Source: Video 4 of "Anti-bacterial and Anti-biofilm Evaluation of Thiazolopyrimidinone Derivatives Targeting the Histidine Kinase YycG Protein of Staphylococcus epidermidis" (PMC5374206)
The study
The authors made derivatives of a compound designed against YycG, a bacterial histidine kinase, and test what they do to free-living staphylococci, to biofilms and to mammalian cells.

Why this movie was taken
It is one of five flow-channel movies, one with solvent only (DMSO) and four with different derivatives. By the listed order this one should be derivative H5-34; no label in the frames confirms it. S. epidermidis ATCC 35984, a biofilm-forming strain, was seeded into a BioFlux microfluidic channel and left 1 h at 37°C to attach. Fresh TSB medium with the derivative at 2 × MIC (MIC: lowest concentration with no visible growth in tube cultures) was then flowed through at 0.15 dyn/cm². Single bright-field view, 10× magnification, no fluorescent marker. Images every 10 min for up to 16 h; the 97 frames fit this. No clock or scale bar is visible.

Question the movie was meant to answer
What happens to attached bacteria, and to biofilm formation, during flow of medium containing this derivative?

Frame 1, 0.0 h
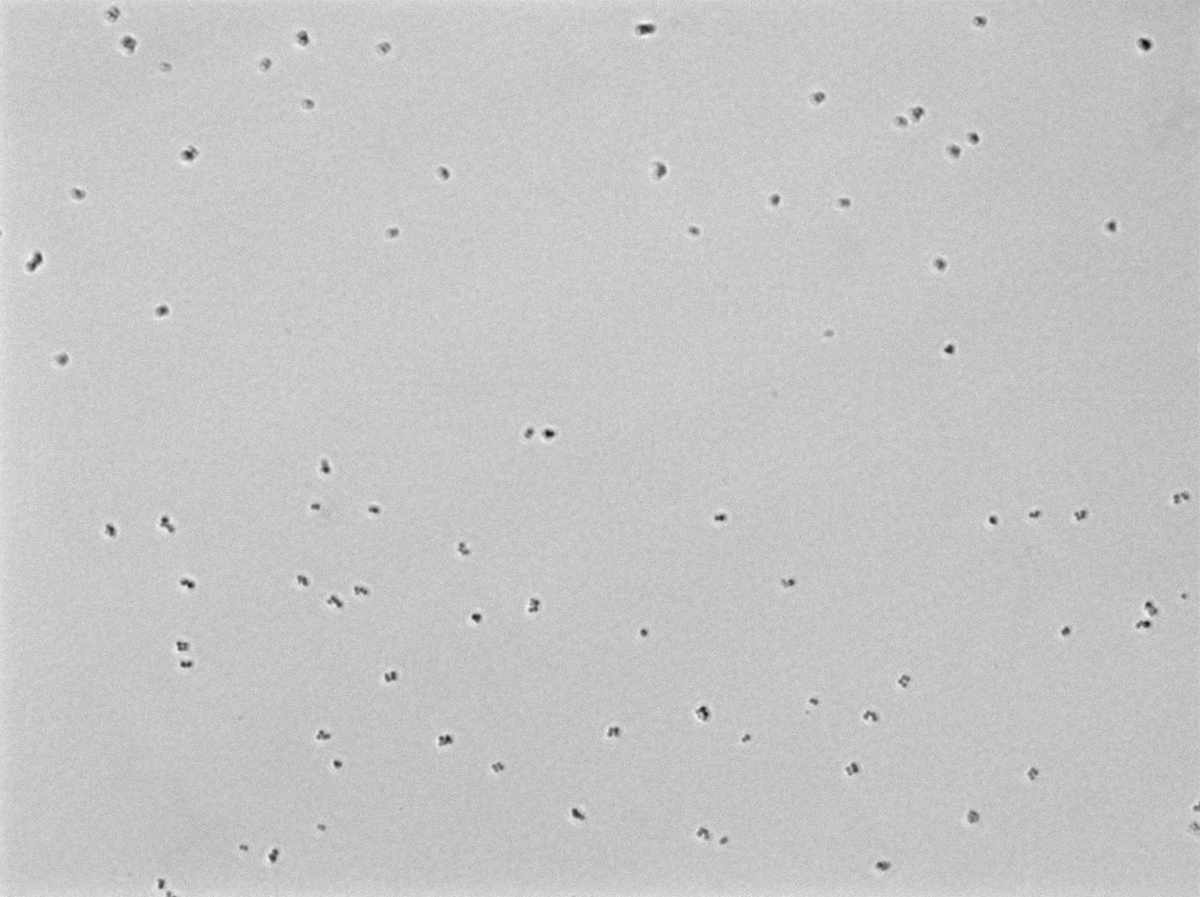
The system is a sparse founder population of *S. epidermidis* on a channel surface, before any biofilm exists. The cocci held on through an hour of attachment as small, separate groups. Singles, pairs, and clusters of three or four cells are resolved in the close-up, as expected of a coccus that divides in successive planes and whose daughters stay joined until autolysins cut the shared wall. Wide bare surface separates the roughly 80 groups, so any later crowding must come from growth or from cells arriving in the flow.

In this species, known from other work, surface proteins such as the autolysin AtlE support first attachment (PMC4330918), and the *ica*-encoded polysaccharide PIA then glues daughters into multilayered biofilm. YycG, with its partner YycF, is an essential sensor-regulator pair that adjusts wall synthesis and autolysin activity to growth. Blocking it should disturb wall remodelling and division, and could stop growth or kill cells.

Flow with derivative at twice the MIC now tests whether these founders divide, stall, lyse or detach. The MIC was measured in tube cultures, so attached cells may respond differently. Bright-field contrast shows cell bodies, not viability, and does not reveal matrix here; slight defocus in part of the field makes cell counts per cluster less certain there.

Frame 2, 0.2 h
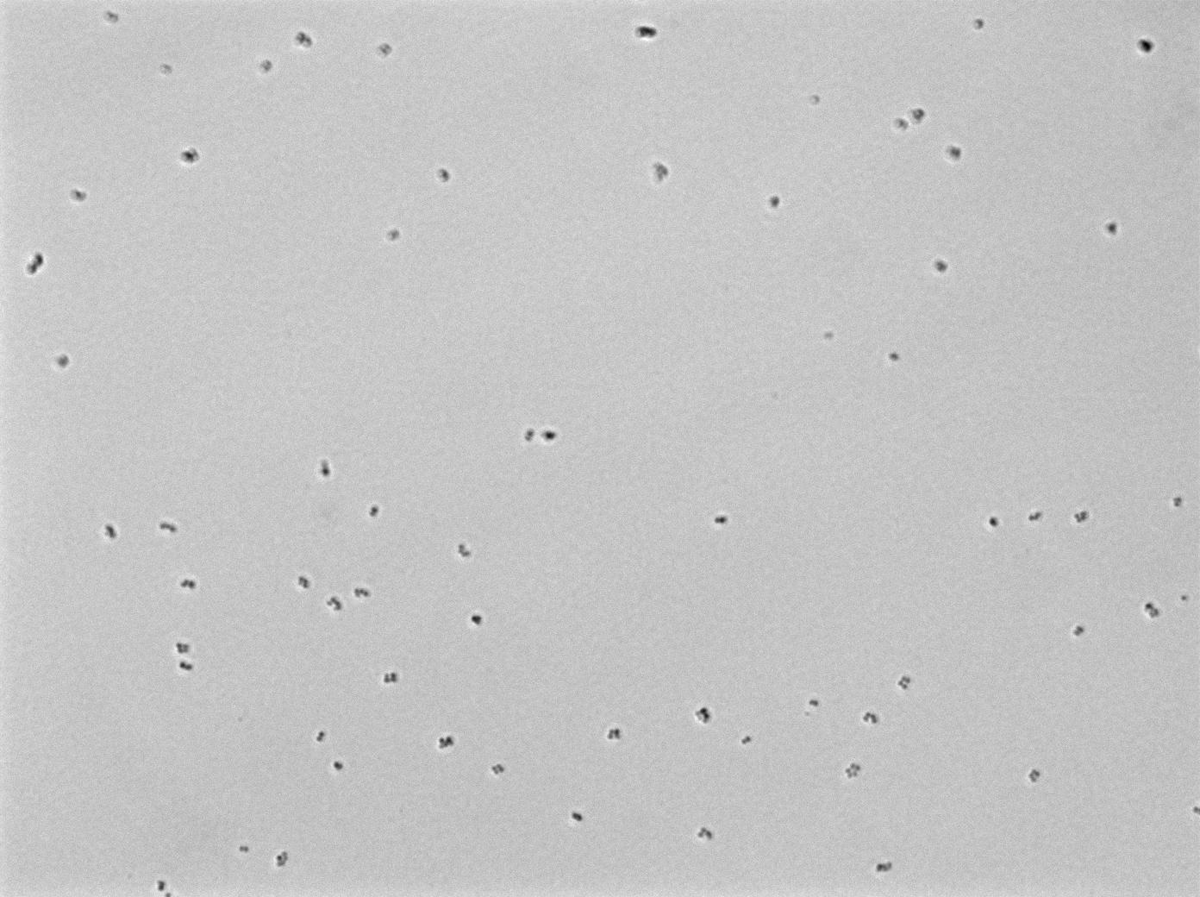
The population's first response is loss of adhesion. About 15 of the roughly 80 founder groups have gone within ten minutes, while most of the rest hold their places. They left whole, and no pale remnants mark their sites, which points to detachment rather than lysis, although lysis between frames cannot be excluded. Other groups have shrunk, as if some cells were shed, and a few have turned or shifted as though held by a limited contact area. One group sits where the surface was bare, so cells swept from upstream or nearby can probably reattach.

Weakly bound cocci probably gave way to shear before surface proteins or PIA secured them. The derivative is not needed to explain this: in the solvent-only movie of the same set, about a quarter of the founders also leave or shift from their sites in the first ten minutes, against about a fifth here. Altered wall turnover would in any case usually take longer to act.

A few survivors look slightly larger or more lobed, including one now resolved as a small rosette. That hints at division or daughter separation, but cell rearrangement or focus could explain it.

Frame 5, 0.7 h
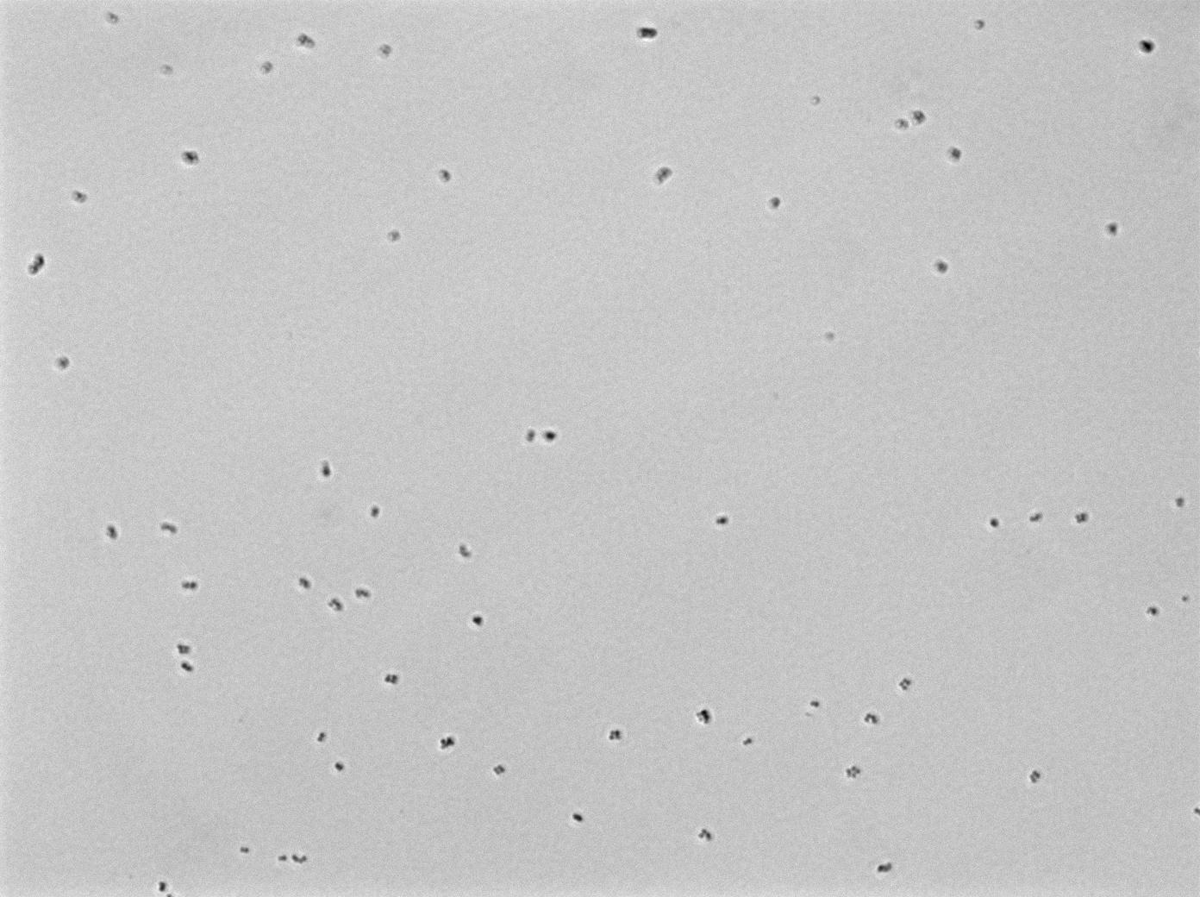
The founders have mostly settled into a stable, non-growing state. Detachment has nearly stopped: of roughly 65 groups, only two left, both within the first ten minutes, and one other shrank as if it shed cells. The weakly bound fraction has probably been stripped, leaving cocci whose surface contacts withstand this shear.

Two drifting groups landed but were each gone ten minutes later, so arrival need not mean lasting attachment. Near the lower edge, one cluster came apart into two small groups side by side, probably pulled apart by flow at a weak junction, though autolysin-driven daughter separation is possible.

No group clearly gained cells over half an hour, but that is shorter than one doubling for these bacteria: retained clusters in the solvent-only movie double roughly once an hour. The rosette is unchanged, so my earlier hint of division is not supported. Lag after attachment or early inhibition by the derivative would both fit; the cells keep their contrast, with no sign of widespread lysis.

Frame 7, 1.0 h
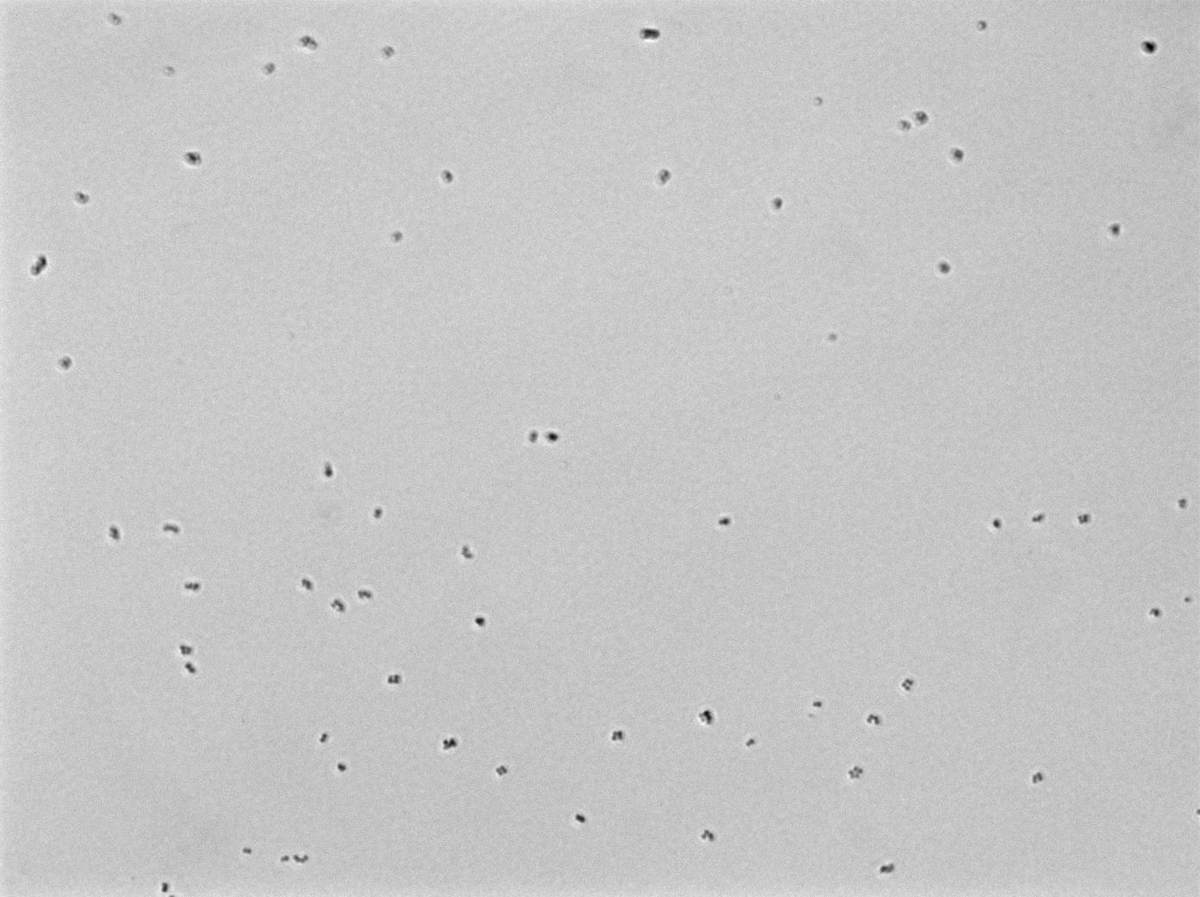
The attached cocci remain in a stable, non-growing state, and adhesion has become firmer still: every founder group kept its site over these twenty minutes, and no new group settled. The only clear change is in one cluster in the upper middle of the field, which lost a lobe in the first ten minutes and is now more compact. It probably shed a cell or two where the daughter-to-daughter or surface contact was weak, although pivoting of the cluster could give a similar outline.

No group visibly gained cells. After a full hour of fresh rich medium at growth temperature, healthy *S. epidermidis* would often have divided at least once, so a simple lag is becoming less likely and growth arrest by the derivative more plausible, though the solvent control is needed to decide. The cells keep their outlines and contrast, so any inhibition is not yet lytic; whether they are alive but halted, or dead and intact, cannot be told here.

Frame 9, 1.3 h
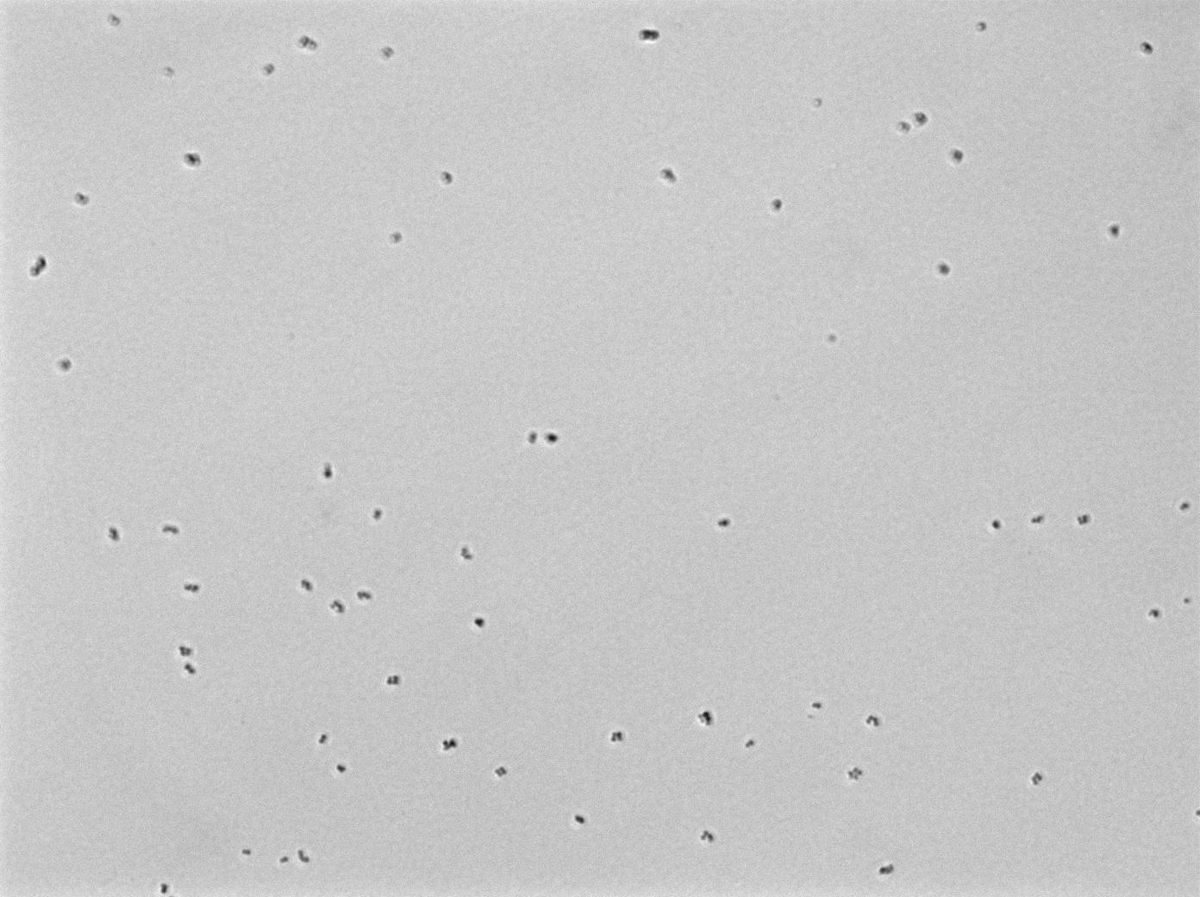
The founders remain non-growing, but adhesion is less secure than I judged at 1.0 h. A four-cell group in the lower right held its site for ten minutes and was gone ten minutes later, leaving no visible remnant, so it probably detached whole rather than lysed.

In that same second ten minutes, the upper-middle cluster that had lost a lobe shifted and turned slightly, a small group near the bottom edge swung upright, and the dense group in the upper right corner became smaller and paler, through reorientation or loss of a cell. Pivoting suggests these groups are held by only one or a few of their cells. Because the changes came together, a brief flow disturbance could explain them, as could slow weakening of surface contacts; neither requires YycG inhibition.

No remaining group clearly gained cells, so growth arrest becomes somewhat more plausible, though prolonged lag is not excluded. With loss but no visible division or lasting settlement, the population is moving away from biofilm formation.

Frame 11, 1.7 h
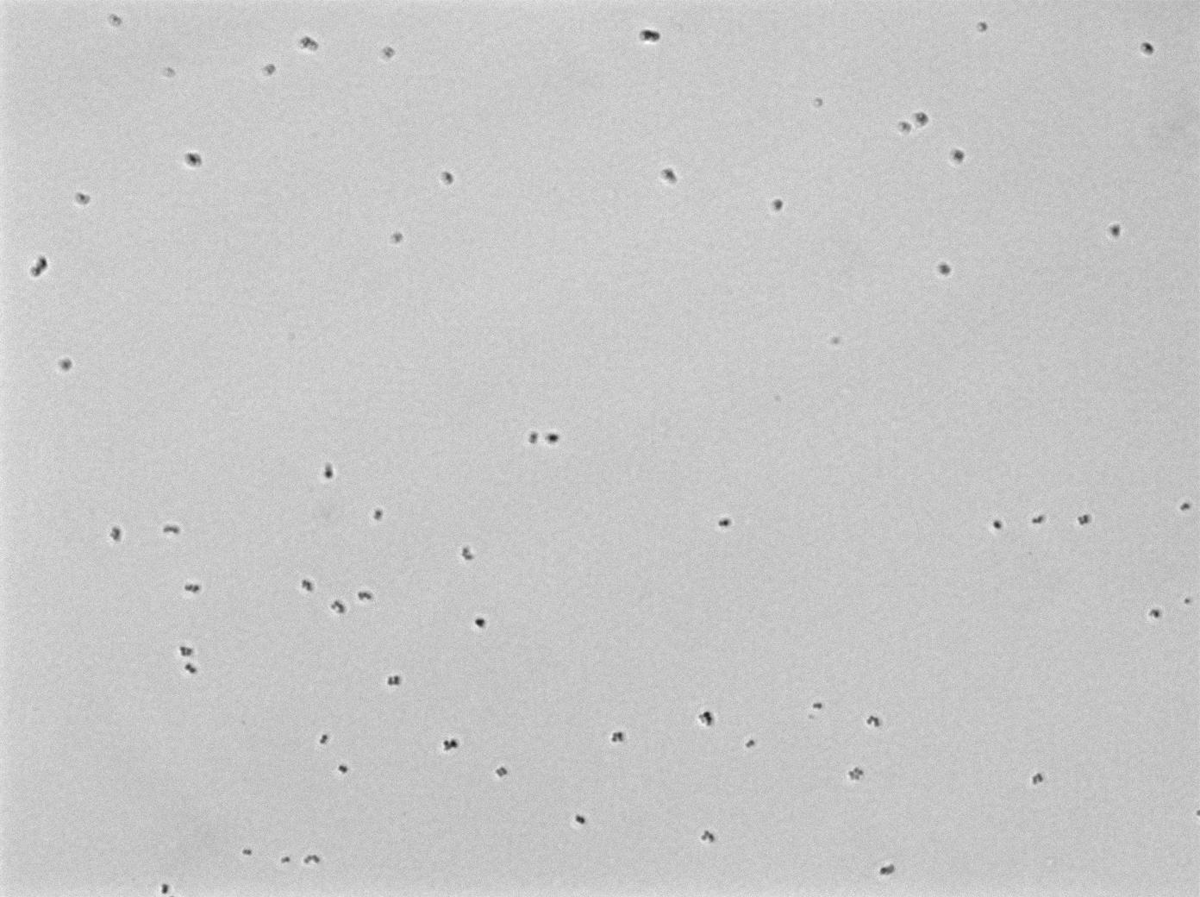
The founders remain attached and non-growing: every group present at 1.3 h is still here, none has newly settled, and none clearly gained cells. The loss seen just before 1.3 h therefore has not become a progressive weakening of adhesion, so a brief flow disturbance or a single weak contact explains it better.

Some contacts still act as pivots. The small group near the bottom edge that had swung upright swung over again within the first ten minutes, ending as a flat, curved row slightly farther from its neighbour. In the second ten minutes, a cluster at the left turned more upright. Both probably hang on by one or a few cells, with the shear turning the rest without breaking the bond or the joints between daughters.

At 100 minutes of fresh medium, continued absence of division makes growth arrest likelier than lag. The cells keep their contrast, so lysis is not evident, but viability remains unknown.

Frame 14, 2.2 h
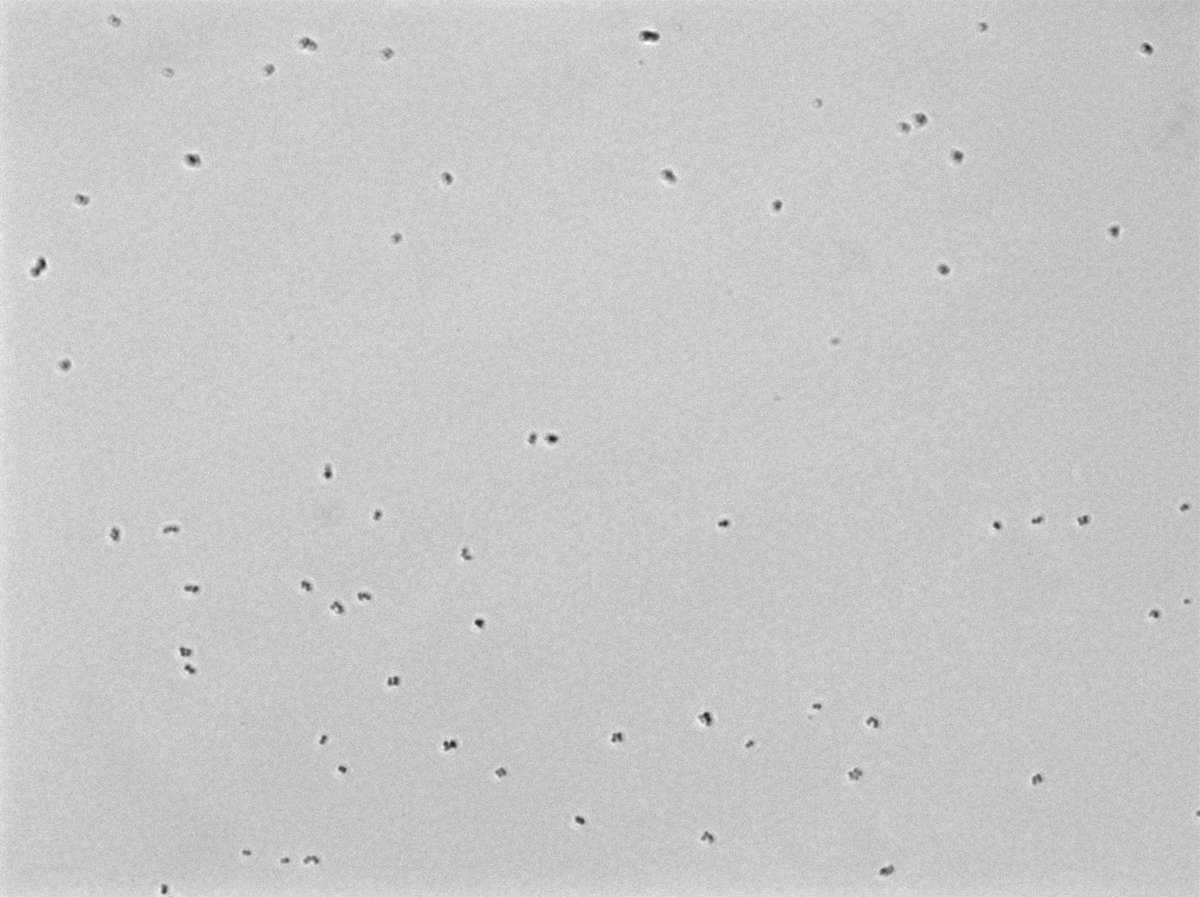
The attached population is static: every founder group kept its site over these thirty minutes, and none clearly gained or lost cells. Even the groups that had pivoted on their contacts, the curved row near the bottom edge and the upright cluster at the left, held their orientation, so the remaining bonds are withstanding this shear.

A few faint, cell-sized specks appeared over bare surface, one beside the topmost dense cluster in the latest frame. The earlier ones were each gone within ten minutes, so they were probably single cocci or debris carried past or briefly touching down; the latest has yet to show whether it stays.

At about 130 minutes, the solvent-only movie of this set already has retained clusters that have grown from a few cells to about a dozen, roughly two doublings. Founders here have made no such gain, so a simple lag is a weaker explanation than growth arrest caused by the derivative. The cells remain intact in outline and contrast, so the arrest is not visibly lytic, and firm adhesion does not show they are alive, since dead cocci can stay bound.

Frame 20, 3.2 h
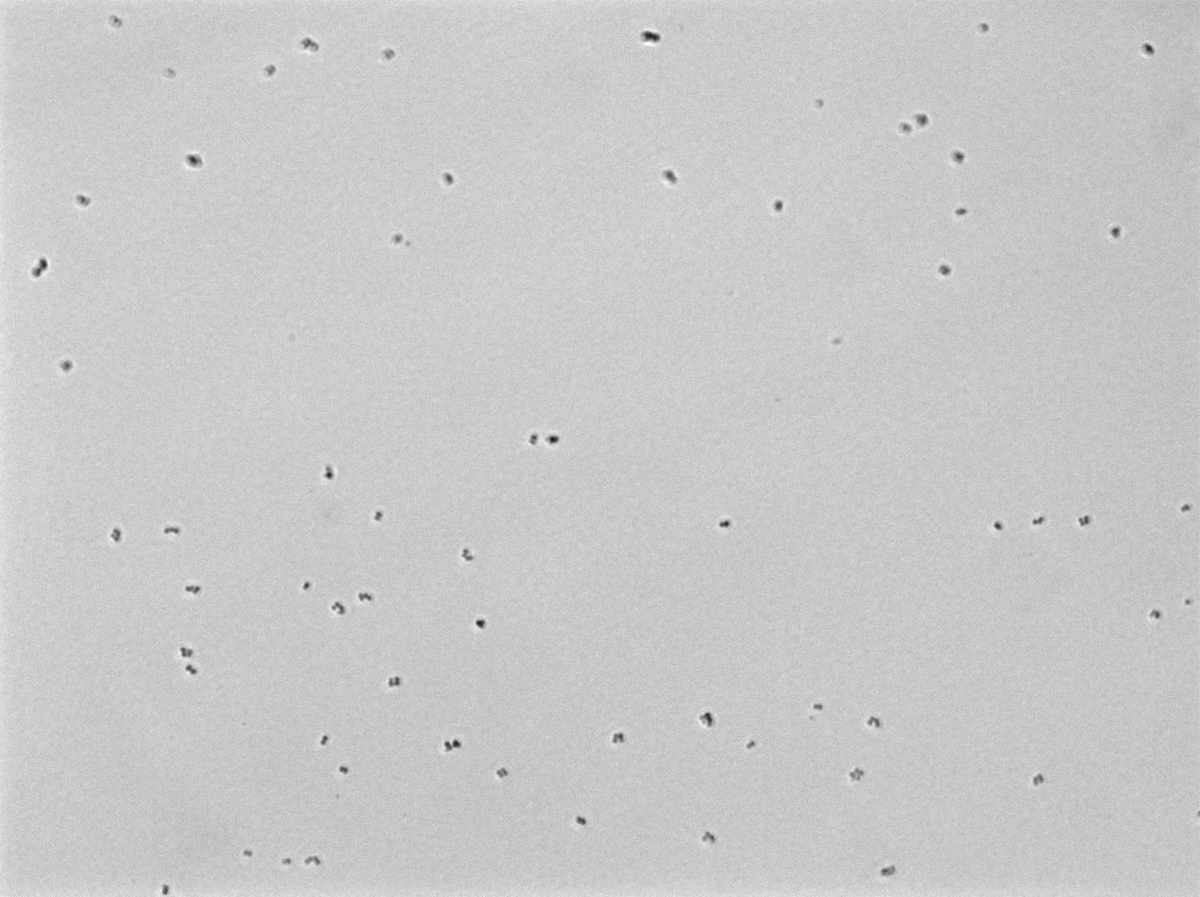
The attached population is still not growing after more than three hours in fresh rich medium. Every founder group kept its site over this hour and none clearly gained cells, which makes simple lag a poor explanation and inhibition by the derivative the likelier one, pending the solvent control.

Small losses and rearrangements continue at weak joints. In the last ten minutes, one of three neighbouring groups left of centre shrank to about a single cell or pair, probably by shedding cells, though tilting could contribute. Over the same interval, a compact cluster in the lower left opened into two lobes, more likely pivoting or partial separation of existing daughters than division, since its cell material did not obviously increase.

Drifting cocci still touch down: one above the right-hand row of three and one beside an upright cluster were each gone ten minutes later, as was the speck beside the topmost dense cluster. A small group has just landed between two founders at upper right, so its hold is untested. Cell contrast persists, without evident lysis.

